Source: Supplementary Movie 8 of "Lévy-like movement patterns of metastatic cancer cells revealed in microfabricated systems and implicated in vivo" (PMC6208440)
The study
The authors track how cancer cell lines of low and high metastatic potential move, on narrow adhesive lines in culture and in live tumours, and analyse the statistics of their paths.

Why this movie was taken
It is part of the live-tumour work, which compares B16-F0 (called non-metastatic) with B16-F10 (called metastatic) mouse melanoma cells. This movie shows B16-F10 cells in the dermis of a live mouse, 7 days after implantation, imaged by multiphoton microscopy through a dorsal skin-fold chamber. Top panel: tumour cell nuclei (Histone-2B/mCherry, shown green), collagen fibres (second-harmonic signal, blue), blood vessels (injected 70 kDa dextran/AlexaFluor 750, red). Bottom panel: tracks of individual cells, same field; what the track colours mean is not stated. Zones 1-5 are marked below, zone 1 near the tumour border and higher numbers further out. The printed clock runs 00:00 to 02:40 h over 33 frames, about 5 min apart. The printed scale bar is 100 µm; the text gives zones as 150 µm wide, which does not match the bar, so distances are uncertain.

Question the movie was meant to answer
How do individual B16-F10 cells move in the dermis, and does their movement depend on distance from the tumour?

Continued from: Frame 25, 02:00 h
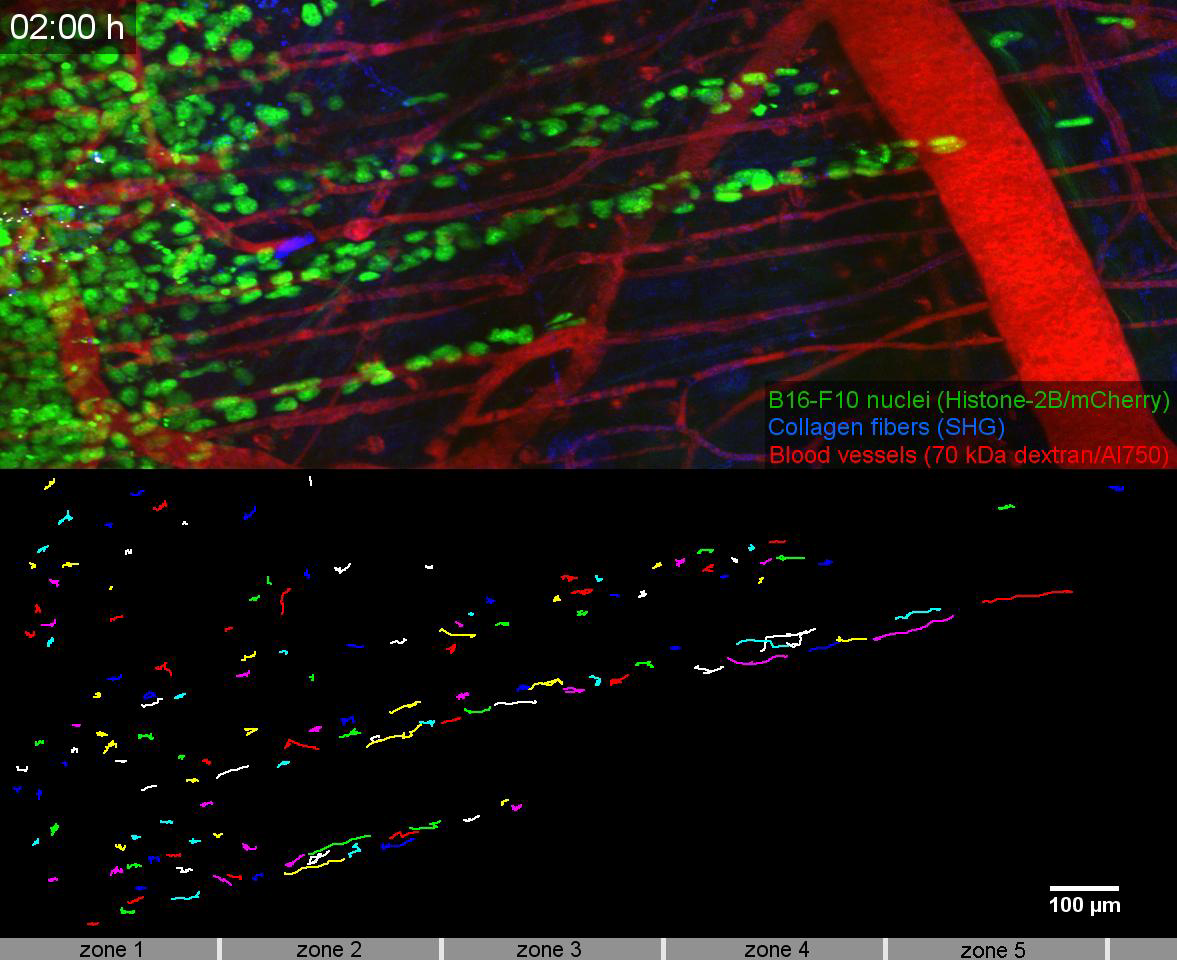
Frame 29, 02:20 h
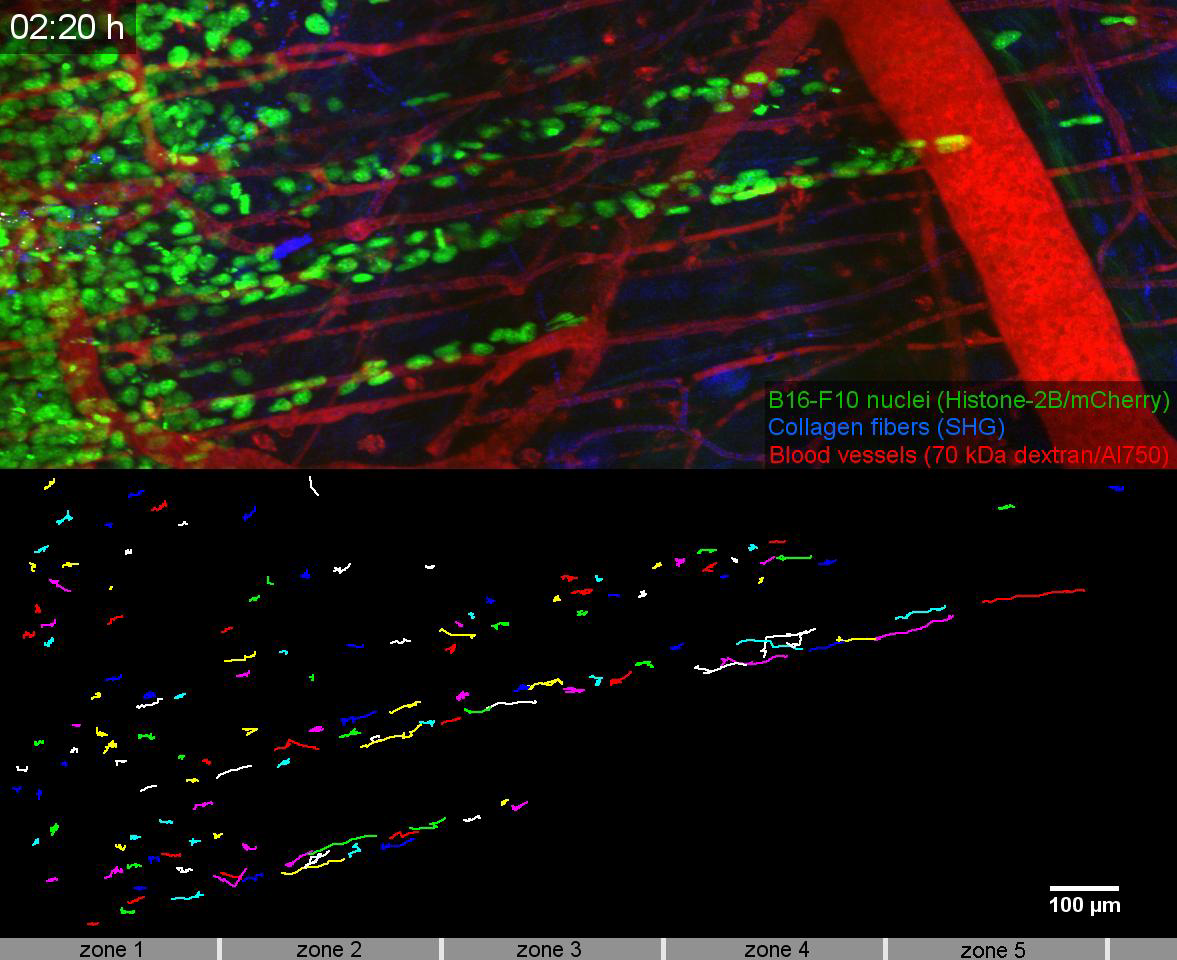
Several B16-F10 cells that have left the mass are now dividing, so proliferation accompanies invasion. Near the zone 4–5 border, the bar of condensed Histone-2B holds until 02:05 and splits at 02:10; by 02:15 two compact bodies lie apart, as in anaphase. Just outside the zone 1–2 border, two touching nuclei condense into ragged masses at 02:05 and sharpen into upright bars by 02:20. In zone 2 of the middle file, another nucleus narrows into a bright plate lying across the file from 02:10. The ordered sequence from round nucleus to ragged mass to plate fits prometaphase and metaphase, and thin interphase nuclei would not explain it.

Around the large vessel, the pioneer beyond it resumes outward at roughly 0.4–1 µm/min, so its near-stall was a pause. The tracks of the two leaders hardly lengthen, and the front of their nuclei lies about halfway across the vessel.

In the middle file, two previously quiet cells burst outward, in zone 2 and in zone 4, the latter mainly by 02:10. Others in zones 2–3 edge back toward the tumour, so pauses, bursts and mixed polarity persist at several distances.

The brighter strip of zone 1 nuclei at 02:05–02:10 fades by 02:15, more likely an imaging change than cell behaviour.

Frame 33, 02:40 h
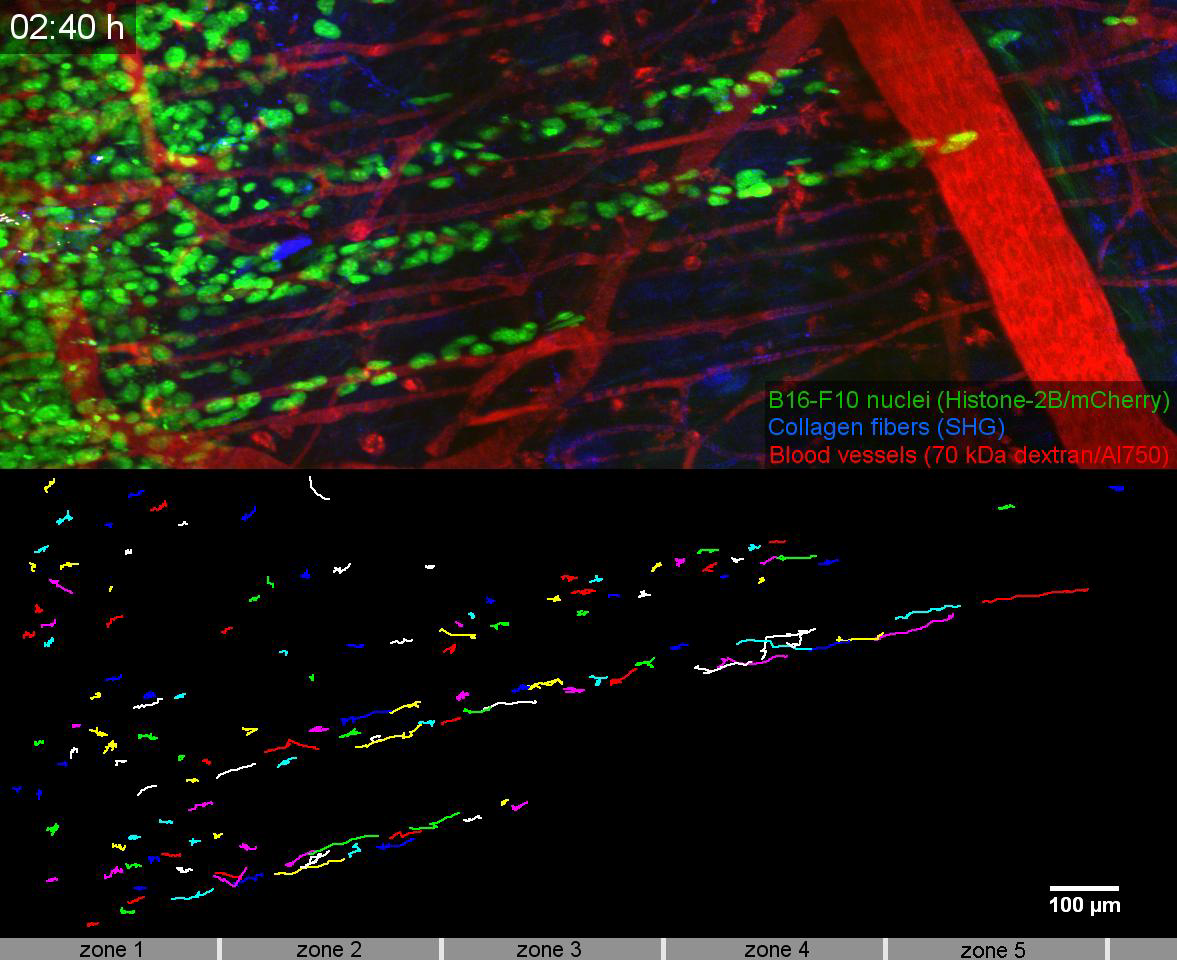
The B16-F10 cells complete three divisions outside the mass as the movie ends. Near the zone 1–2 border, one chromatin plate splits by 02:25 and its neighbour by 02:30, and the four compact daughter masses draw apart until 02:40. In zone 2 of the middle file, the plate also splits by 02:25, along the file's axis, and the daughters separate. The metaphase-to-anaphase sequence is clear in Histone-2B; cytokinesis is not labelled.

One middle-file leader gains about 0.5–1 µm/min outward at the large vessel, while its companion stays put and the pioneer beyond nearly stalls again. The front of the two adjoining nuclei is just past the middle of the vessel, tapered and tilted along the path, as if squeezing through a tight plane. The vessel narrows by about 5% in the last frame only, with streaks along its axis, so a depth or flow change may exaggerate this shape.

Lower-file cells still move both ways, one outward into zone 3 and another tumourward in zone 2. The touching bright nuclei in zone 4 have angular, overlapping tracks that may include linking errors.

Over 2 h 40 min, tracks spanning more than about 20 µm (by the zone width) are 1 of 65 in zone 1, 13–25% in zones 2–4 and 3 of 6 in zone 5. This supports a role for position, probably through crowding and tissue guidance rather than distance itself, since slow cells also occur far out.

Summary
B16-F10 melanoma cells invade the dermis along narrow routes beside parallel microvessels, probably tissue planes of low resistance. At 00:00 their Histone-2B/mCherry nuclei are crowded in zone 1, thin into files through zones 2–4, and are isolated in zone 5. Within 20 minutes most cells barely move while a few burst along the file axis, outward or back toward the tumour. Pauses and bursts then pass from cell to cell until 02:40, so the routes guide the path without setting its polarity.

The most persistent cell passes over or under the large vessel. Its nucleus stretches at the far margin by 01:00, shortens once clear at 01:20 and continues outward, pausing around 02:00. It averages about 0.4 µm/min by the zone width or 0.9 by the bar; the zone width is likelier, since the bar would make typical zone 1 nuclei about 26 µm long. Two middle-file nuclei creep along almost the same route and are just past mid-vessel at 02:40. Actomyosin-driven squeezing would explain this, but protrusions, adhesions and matrix gaps are not labelled.

Between 01:55 and 02:40, four cells outside the mass condense their chromatin into plates that split, so cells divide along the invasion routes as well as migrate.

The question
The movie answers the question partly. Individual cells move intermittently, nearly straight along the files, and in both directions. Tracks spanning more than about 20 µm (by the zone width) are 1 of 65 in zone 1, 13–25% in zones 2–4 and 3 of 6 in zone 5, so movement does vary with position. It does not rise simply with distance: zone 3 has fewer long tracks than zone 2, and slow cells occur in every zone. In the companion B16-F0 movie, such tracks are at most 5% in any zone, although zone 1 medians are similar. Crowding and guidance change along with distance, so their effects cannot be separated here. Zone 5 has few cells, tracks may be mislinked or end early, and this is one field per line.

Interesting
First, the pioneer and two followers take nearly the same line at the large vessel, and the pioneer's nucleus lengthens at its margin and then recovers (00:40–01:20). They may share a pre-existing or pioneer-widened perivascular plane. I am fairly confident of the shared line and shape change, but not of the cause. Depth-resolved stacks with membrane and basement-membrane labels, plus protease inhibition, would test this.

Second, close neighbours in the files move in opposite directions (00:40–02:40). Polarity may be set cell by cell, with little outward chemotactic bias. I am confident of the opposed movement, less so of the cause. Imaging a polarity or Rac reporter with a cytoplasmic label could show whether reversals follow contact.

Third, rounded bodies between the vessels gain dextran steadily in place, from almost none at 00:00 to about 60 patches at 02:40. They are probably perivascular macrophages, which take up circulating dextran in mouse skin (PMC4961461). Similar bodies appear in the B16-F0 movie, so this is not special to B16-F10. Over the same period collagen signal falls by about 40%, so slow depth drift may contribute, and from about 01:50 blood in the large vessel turns grainy, probably because flow slows. A macrophage reporter, depth-corrected imaging and line scans of red-cell speed would decide.

